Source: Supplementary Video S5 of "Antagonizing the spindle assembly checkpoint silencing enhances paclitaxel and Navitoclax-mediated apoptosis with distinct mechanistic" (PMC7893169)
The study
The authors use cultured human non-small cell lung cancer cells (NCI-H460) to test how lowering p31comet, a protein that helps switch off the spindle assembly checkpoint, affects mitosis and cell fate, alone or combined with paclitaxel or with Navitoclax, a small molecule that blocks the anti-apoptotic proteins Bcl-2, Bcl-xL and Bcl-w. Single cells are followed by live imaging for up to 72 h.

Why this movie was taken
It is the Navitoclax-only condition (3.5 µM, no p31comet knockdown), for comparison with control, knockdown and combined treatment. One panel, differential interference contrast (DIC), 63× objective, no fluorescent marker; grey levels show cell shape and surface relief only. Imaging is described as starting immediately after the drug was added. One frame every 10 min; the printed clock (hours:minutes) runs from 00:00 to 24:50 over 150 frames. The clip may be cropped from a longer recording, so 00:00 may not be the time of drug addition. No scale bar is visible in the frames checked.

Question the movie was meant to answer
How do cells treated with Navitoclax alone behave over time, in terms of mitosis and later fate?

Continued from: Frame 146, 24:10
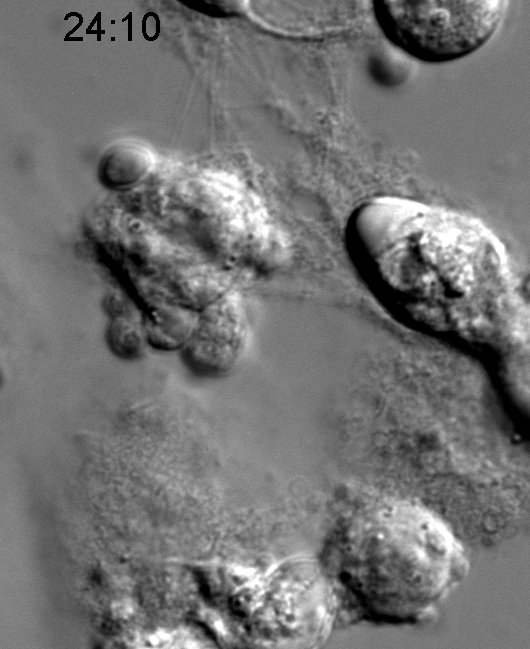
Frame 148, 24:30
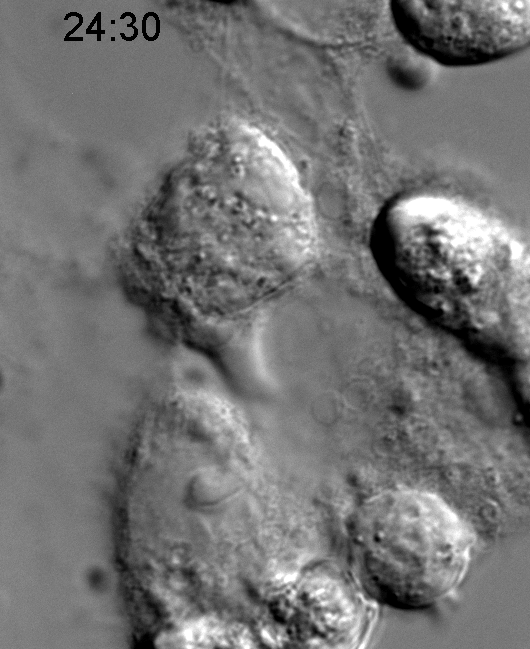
The lower left daughter, the last of the left pair still flat, begins to contract. It remains thin at 24:20, but by 24:30 its outer margin has pulled inward further than the field's general shift, its body has thickened, and an internal curved profile, probably a nuclear fold or nucleolus, has appeared. Its sister looked much like this just before blebbing, so apoptosis-like collapse may follow. No blebs cover it yet, and early mitotic rounding or simple detachment cannot be excluded.

The upper left daughter meanwhile calms within 20 minutes. Its terminal sphere is gone by 24:20, and by 24:30 its clustered lobes have given way to a smoother, granular body, probably as a rebuilt cortex draws blebs back in, although release of the sphere was not seen. A clear, organelle-poor projection now tapers toward its sister, either a new protrusion or a stretched bleb.

The upper cell's clear cap loses its sharp inner border as granules move closer, and the lower right cell smooths, so blebbing still pauses without clear lysis.

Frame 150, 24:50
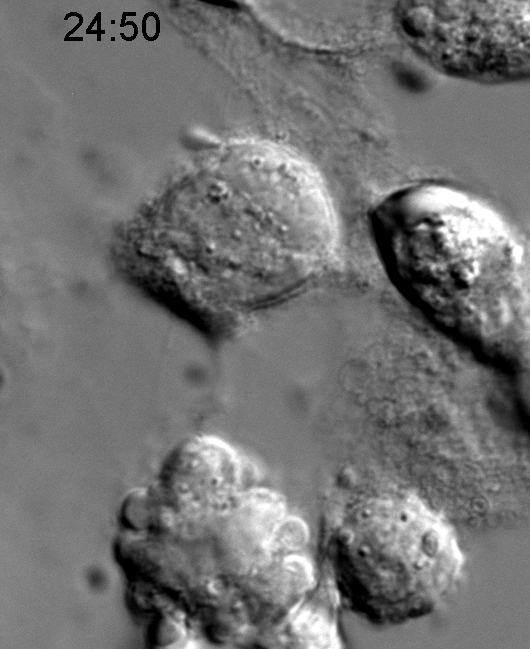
The lower left daughter completes the switch I suspected, collapsing about 24 h after its division. Within ten minutes its thin body contracts into a mass covered with blebs, leaving fine retraction fibres, so mitotic rounding is now unlikely. By 24:50 a large granular lobe and several clear spheres have replaced the smaller, crowded lobes, suggesting that cytoplasm is still being driven outward where membrane lifts off the cortex. Its sister collapsed only about 80 minutes earlier. In other cells, recently divided sisters die almost together because they inherit similar protein levels, but the match weakens as sisters age (PMC4207462), so inheritance is a less certain explanation for this day-old pair.

The upper left daughter's clear projection becomes a straight tether toward its sister at 24:40, then fades, so adhesion under tension fits better than a new protrusion. Its body stays smooth apart from one small new bleb, while the lower right cell roughens again.

The clip thus ends with divisions completed and delayed, asynchronous apoptosis-like collapse, but no proven lysis. Without a control, Navitoclax cannot be assigned as the cause.

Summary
The system balances cortical tension and adhesion against mitochondrial survival signalling. Navitoclax blocks Bcl-2, Bcl-xL and Bcl-w but spares Mcl-1, so a cell should survive until death signals exceed what remains. With p31comet present, two cells divided at the start: one is visibly in anaphase at 00:20, both have paired daughters by 00:30, and from about 01:40 the four daughters flattened into interphase. They stayed adherent for hours, some moving their organelle-rich cytoplasm. The upper cell probably divided too, parting into two granular bodies at 13:20 to 13:30, and the lower right daughter may have divided again near 13:40; neither is fully in view. Blebbed, sphere-bearing material entered from the field edge at 15:20. The upper cell, flat at 16:00, had detached and blebbed by 16:10, and the probable lower right daughter collapsed by 16:40. The left daughters, which did not divide again, stayed flat much longer, collapsing at about 23:20 to 23:30 and 24:30 to 24:40. Collapse began abruptly, consistent with caspase-driven actomyosin contraction, but blebs were often drawn back in and at least one rounded cell briefly respread, so the cortex remained active. One right-hand cell, probably the other right daughter, was still flat at 24:50. No lysis was evident.

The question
The movie answers it partly. Two cells completed division and their daughters respread (00:30 to 03:10), and a third probably divided at 13:20 to 13:30, so this treatment did not prevent mitotic exit. The step from anaphase to paired daughters took about 10 min, as in the control clip. Mitotic duration cannot be measured for the first two, because they were probably already in mitosis at 00:00, and time since drug addition is uncertain. Later, most of the followed cells collapsed from a flat, interphase-like state, as if by post-mitotic apoptosis (16:10, 16:40, 23:30, 24:40). The delay ranged from under 3 h after the upper cell's probable division to about 24 h. None visibly died in mitosis. Final fate is unresolved: the cells at 24:50 are rounded or blebbing without proven lysis, and one remains flat. A handful of cells cannot show that Navitoclax caused the collapse or how common it is: the control clip ends at 00:30, before any fate could be seen, and elsewhere Navitoclax alone was cytotoxic to H460 only above 13 µM (PMC9229367), well over the dose here.

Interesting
First, blebbing was repeatedly reversible: the upper cell reabsorbed its lobes by 19:00, and the lower right body formed a broad sheet at 20:20. This could mean sublethal or slow caspase activity. I am confident of the reversal, not of recovery. A caspase-3 reporter with annexin V and propidium iodide, followed by drug washout, would test it.

Second, the cells that probably or possibly divided near 13:30 collapsed about 3 h later, whereas the left sisters, which did not divide again, lasted 23 to 24 h and then collapsed about 70 to 80 minutes apart. Passing through mitosis under the drug might have lowered the threshold, but the first divisions did not kill quickly, so chance or neighbour signals are as likely. Shared inheritance might explain the left sisters' similar timing, although such synchrony weakens with age (PMC4207462). Confidence is low with so few cells. Death times could be compared across many lineages, aligned to division, with tagged Mcl-1 and a chromatin marker.

Third, the upper cell developed a sharp internal hollow (22:50) that shrank by 23:10. It could be a vacuole, a nuclear fold or crowded organelles; my confidence in any of these is low. Nuclear, lysosomal and endosomal dyes with z-stacks would distinguish them.

